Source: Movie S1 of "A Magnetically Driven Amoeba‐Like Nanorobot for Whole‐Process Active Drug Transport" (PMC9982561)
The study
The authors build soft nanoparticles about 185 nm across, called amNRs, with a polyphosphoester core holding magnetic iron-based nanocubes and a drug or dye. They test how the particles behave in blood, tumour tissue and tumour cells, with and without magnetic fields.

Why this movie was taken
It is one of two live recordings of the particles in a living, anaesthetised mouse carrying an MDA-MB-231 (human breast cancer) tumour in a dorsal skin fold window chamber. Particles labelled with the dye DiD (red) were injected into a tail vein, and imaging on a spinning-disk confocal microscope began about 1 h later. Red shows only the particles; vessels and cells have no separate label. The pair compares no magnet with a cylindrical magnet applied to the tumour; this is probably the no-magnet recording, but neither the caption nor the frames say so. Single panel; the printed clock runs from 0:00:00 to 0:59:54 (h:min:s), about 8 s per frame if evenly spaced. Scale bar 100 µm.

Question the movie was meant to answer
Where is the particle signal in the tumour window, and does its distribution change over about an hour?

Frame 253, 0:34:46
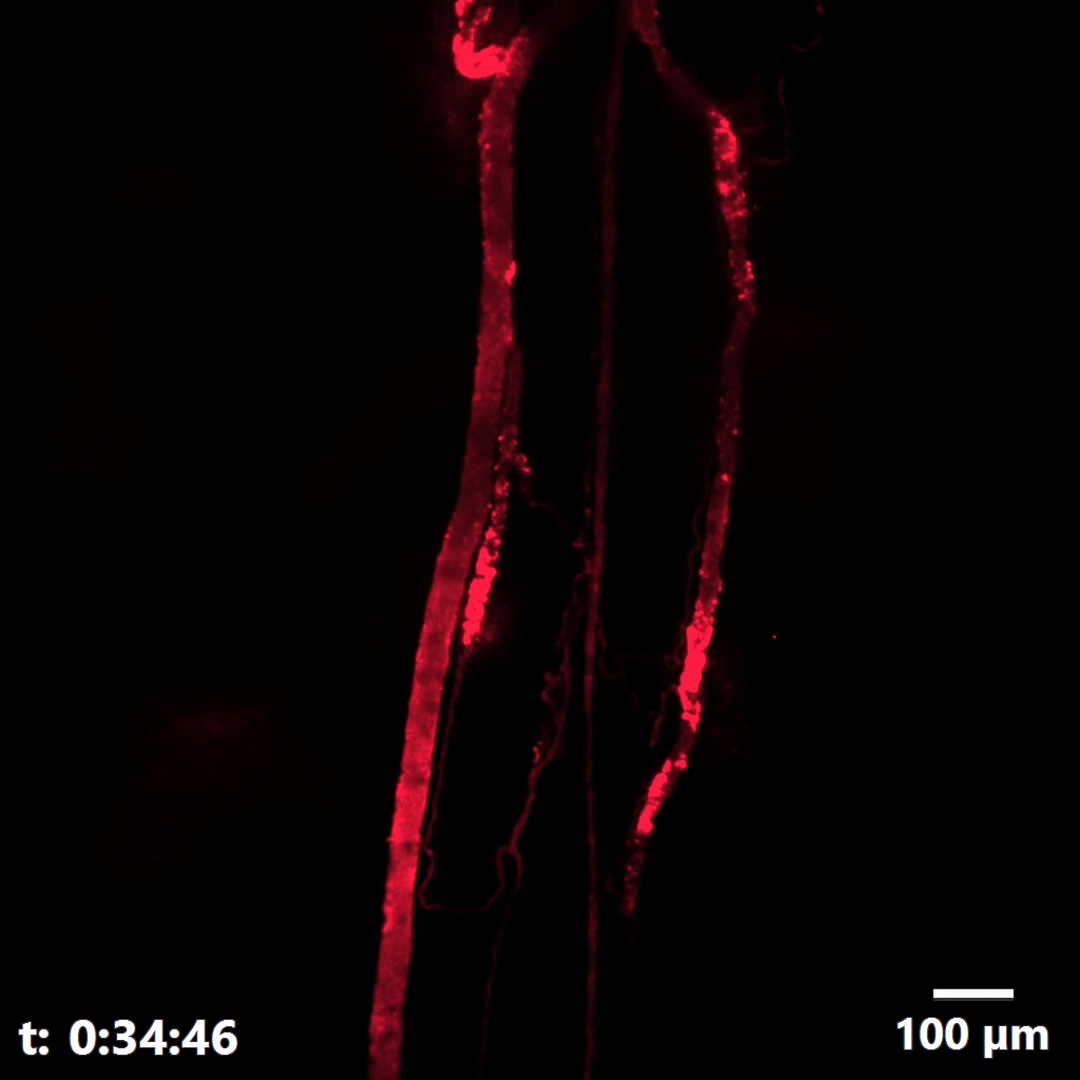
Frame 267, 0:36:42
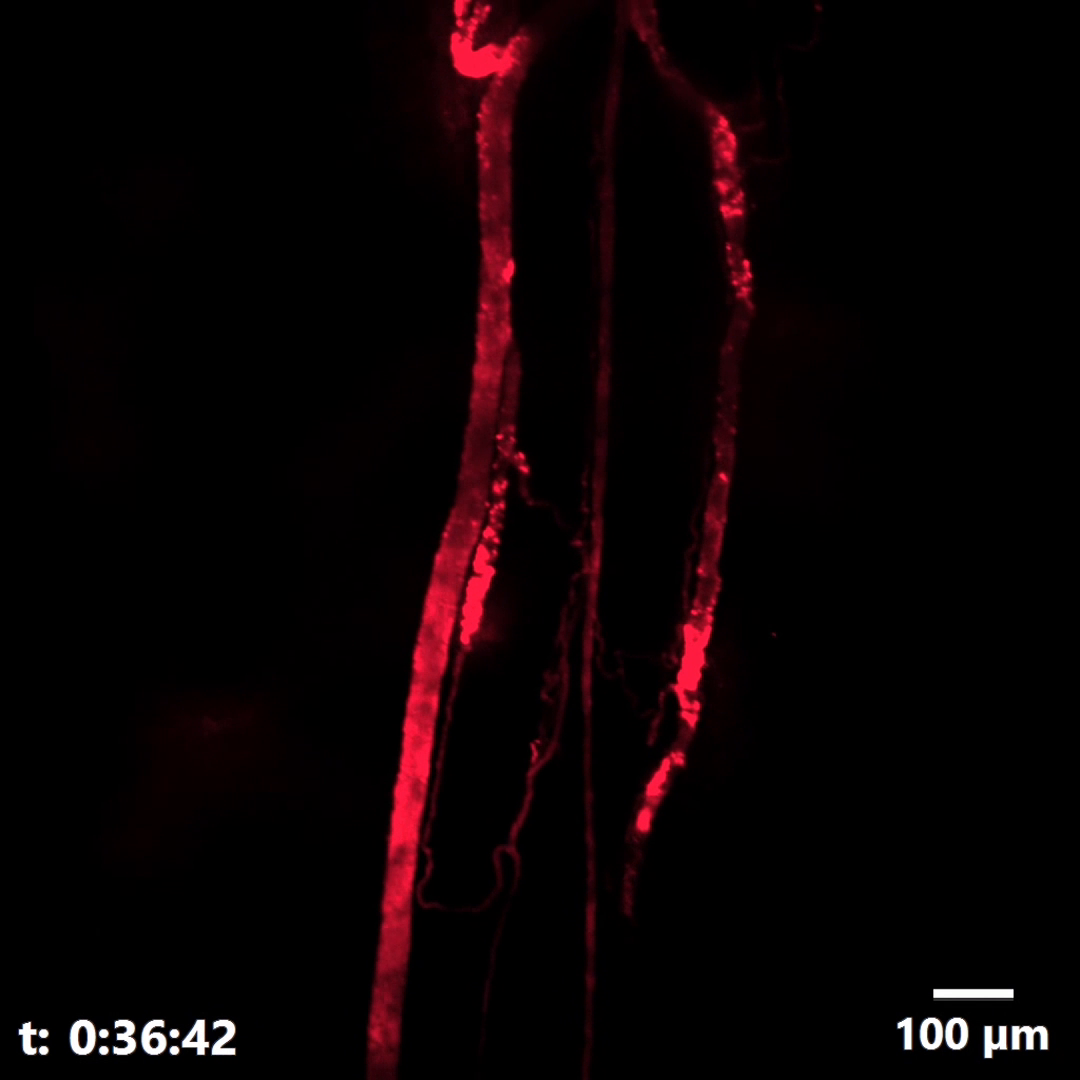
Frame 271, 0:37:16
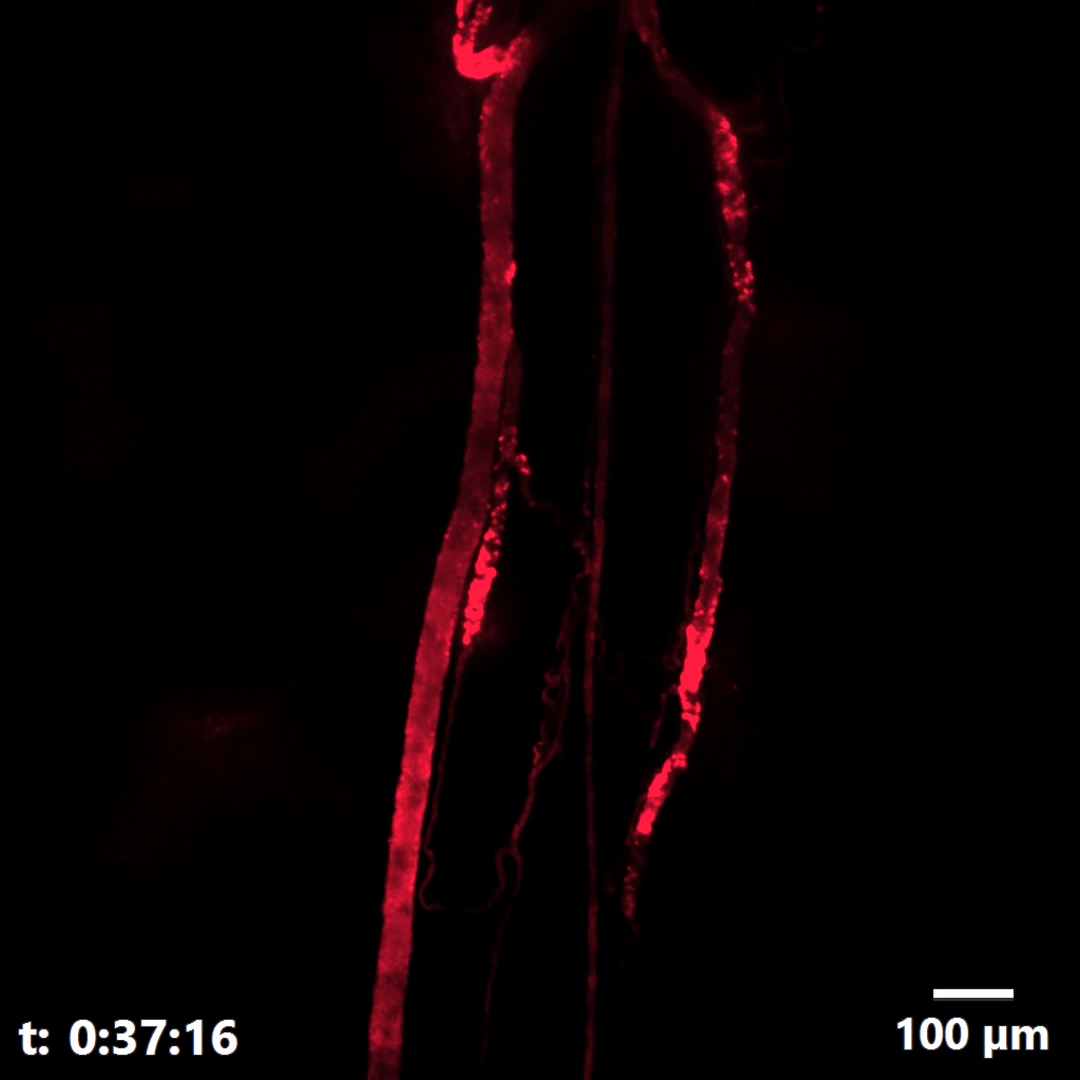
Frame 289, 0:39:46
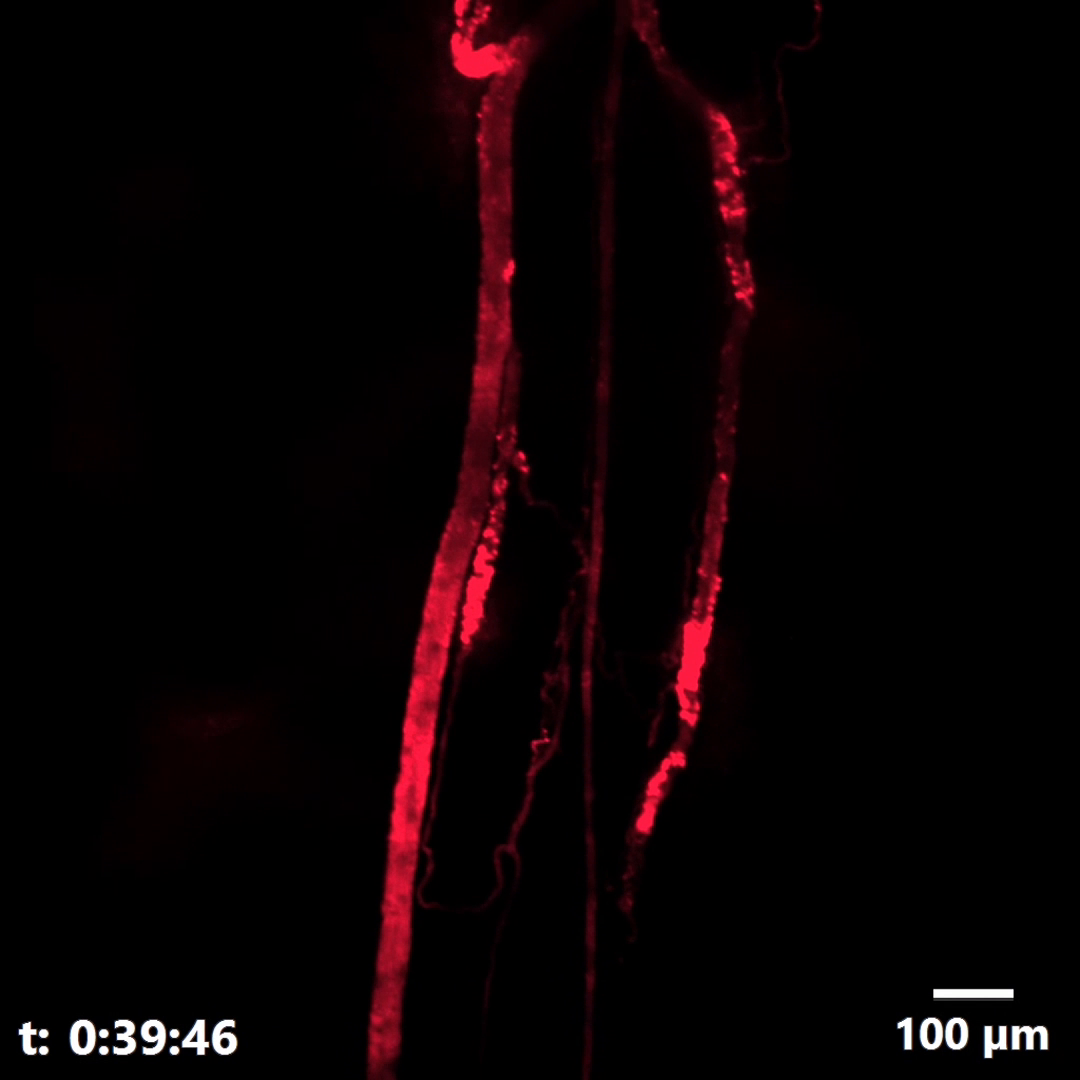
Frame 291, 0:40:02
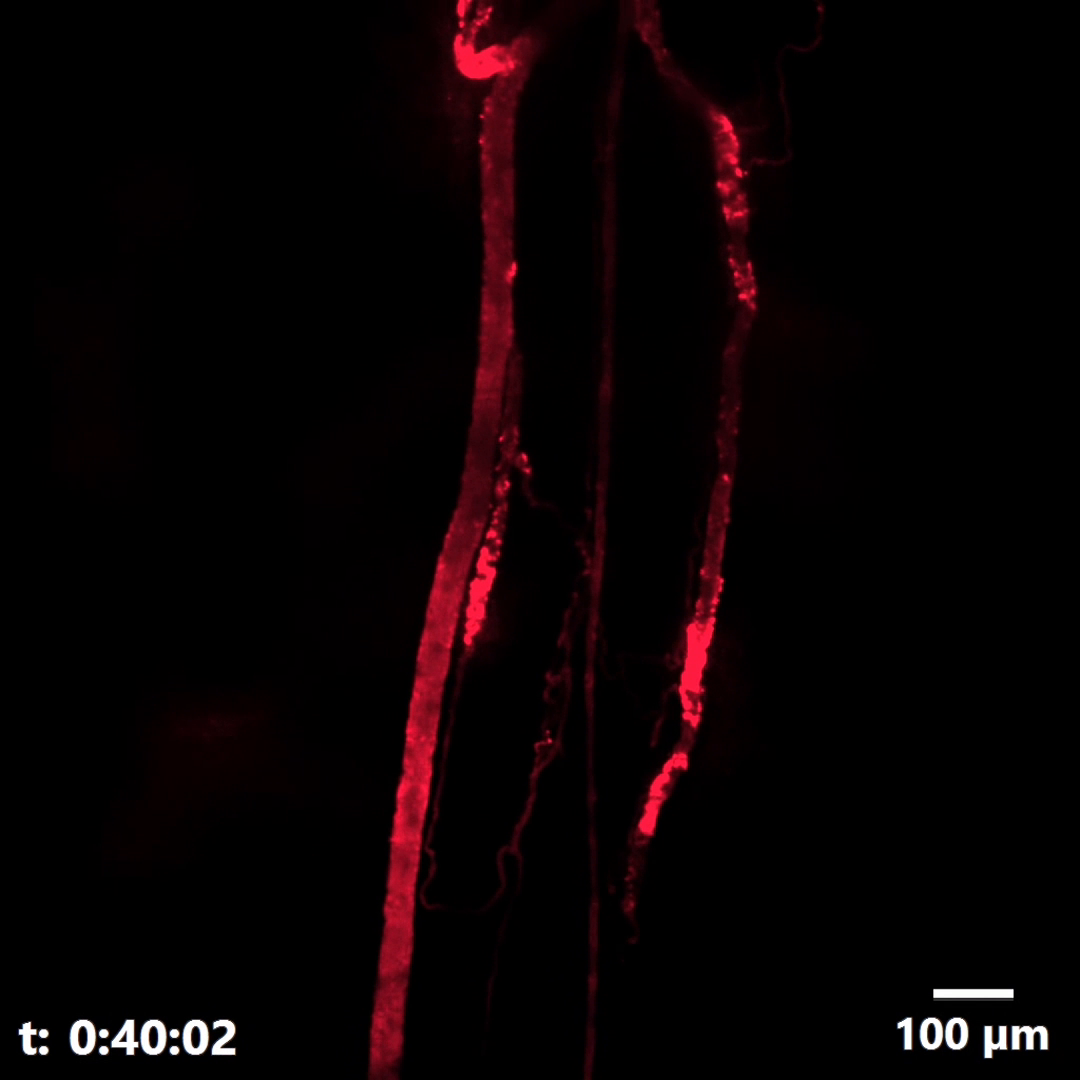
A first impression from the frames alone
Tiny particle-bearing spots migrate singly through the tissue at a few µm per minute. Frames and notes: isolated spots appear outside the far vessel at about 0:30 to 0:37, 0:44 to the end and 0:53 to the end. They move about 4 to 7 µm per minute and pause or fade independently, while nearby grains stay still. Established: this is within the range of crawling leukocytes, and leukocytes can carry nanoparticles into tumour tissue. Inference: cell-borne transport may be a second route beside diffuse leakage. The spots look smaller than a whole cell, so a loaded endosome compartment inside an unlabelled cell would fit.

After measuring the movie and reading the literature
A particle-bearing spot wanders outside a tumour vessel
In one live mouse tumour, one tiny red spot wandered for half an hour outside the labelled blood vessels and a second joined near the end; their speed suits crawling immune cells that carry drug particles, but no cell label was used to test that.

What is untested comes first. No cell, plasma or lymphatic label was used, so neither a leukocyte nor an unseen vessel can be proved, and red shows dye rather than intact particles. The evidence is two clear spots in one recording of one mouse.

The movement itself is real. Spot A was found in 206 of 247 frames from 25.7 min to the end, covering 218 µm of path and 76 µm net at about 6 µm per minute; spot B went 38 µm in the last 7 min. Over the same frames 87 fixed grains shifted 2 µm in the median and 7.7 µm at most. In open tissue, shuffling the frames removed every mover. Motion is faster than diffusion even in A's nearly unbroken runs (exponent 1.67). Its heading lasts about three minutes and is lost by six to eight.

The first reader's count was too high. The early and later groups are most simply one spot that dims and returns: open tissue holds no more than one spot in 244 of 247 frames, and none before frame 188. Gaps of up to eight frames make identity an inference. Clear pausing was seen once.

A host cell carrying particles is my preferred explanation, about 65% likely. Neutrophils in small tumours have comparable speeds, and labelled neutrophils and monocytes have been seen taking particles out of tumour vessels. Three results pull against it. The vertical speeds of A and B correlate at 0.74 while both are visible, so a shared push by fluid or tissue cannot be dismissed, although their horizontal speeds do not correlate (-0.11). The spots are 4.7 and 6.5 µm wide, small for a leukocyte; a loaded compartment fits, but the display clips dark tissue to black, so it is not established. And the magnet movie gives no clear repeat: one faint drifting spot, with slow tissue creep nearby. An unperfused capillary or lymphatic also remains possible, although no red line marks A's path before it appears.

A faint object moved outward from near the far vessel at about 18-22 min. It may be A leaving the vessel; the haze prevents a decision.

The source paper says the no-magnet signal stayed in the vessels for 60 min. Its fixed sections already show some red away from vessels without a magnet, and the movie adds two moving spots. That is an exception to the wording, not evidence of a useful delivery route. The nearest paper, PMC10674452, already reports the process in labelled cells; only the particle type would be new. A leukocyte reporter plus plasma dye in this window would decide it.

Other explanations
1. Cell or clump creeping along an unseen, unperfused capillary or a lymphatic: about 18%. For: thin path, no vessel label. Against: no red line under A's path in the mean of frames 1-180 (value 0), although other fine capillaries carry red; A doubles back.

2. Debris or aggregate moved by interstitial flow or local tissue motion: about 14%, raised after a check. For: vertical speeds of A and B correlate at 0.74; small bright spots. Against: horizontal speeds do not (-0.11); A moves left and B right in frames 400-415; fixed grains do not follow. Halo texture shift between frames 384 and 434 was about 0 in two of three strips; the third gave an unstable result (4.0, -4.4 px), so flow is not excluded there (an applied 5 px shift was recovered).

3. Free 185 nm particles diffusing: under 1% (exponent 1.67-1.89).

4. Stage drift, registration, hot pixel or compression: about 2%.

5. Within the cell reading, a dye-stained tumour or stromal cell, or dye transfer without particles: cannot be separated from a leukocyte.

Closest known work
Nearest: PMC10674452 (opened). Same: live tumour imaging of particle-loaded neutrophils leaving vessels and migrating (PLGA), and magnetic particles carried out by neutrophils and by monocytes. Differs: cells identified with antibodies, 4T1 tumours, other particles; its DiD liposomes were not taken up by neutrophils in vivo, which is a caution for reading DiD as cell cargo. Left as new here: only the particle type (amNR), and only if the spots are cells.
PMC6603174 (opened): neutrophil speeds in small tumours; same speed range, no particles.
PMC4711745 (opened): nu/nu window chamber; polymer particles in perivascular host cells by 1-3 h; no migration passage found.
PMC6071013 (opened): leukocyte tracking in tumour interstitium; method only.
PMC6896201 (not opened; abstract): donor monocytes migrating in tumours.

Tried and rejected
Whole-field mover count: 21 real against 15, 16 and 21 shuffled (links slide along vessels), uninformative.
Upper-left halo: 13 movers against 2-9 shuffled; left patch: 2 against 1-5; near halo 0; crowded or empty, not claimed.
B before frame 384: backward link jumped among halo grains, discarded.
Whole-field focus as cause of A's fading: r = -0.20, rejected.
Claim that A and B move fully independently: withdrawn after the vertical correlation of 0.74.
Movie 2 'stationary spots of similar size': corrected; the two fixed spots are 7.5 and 7.9 µm wide, the drifting one 4.6 µm from 4 fits.

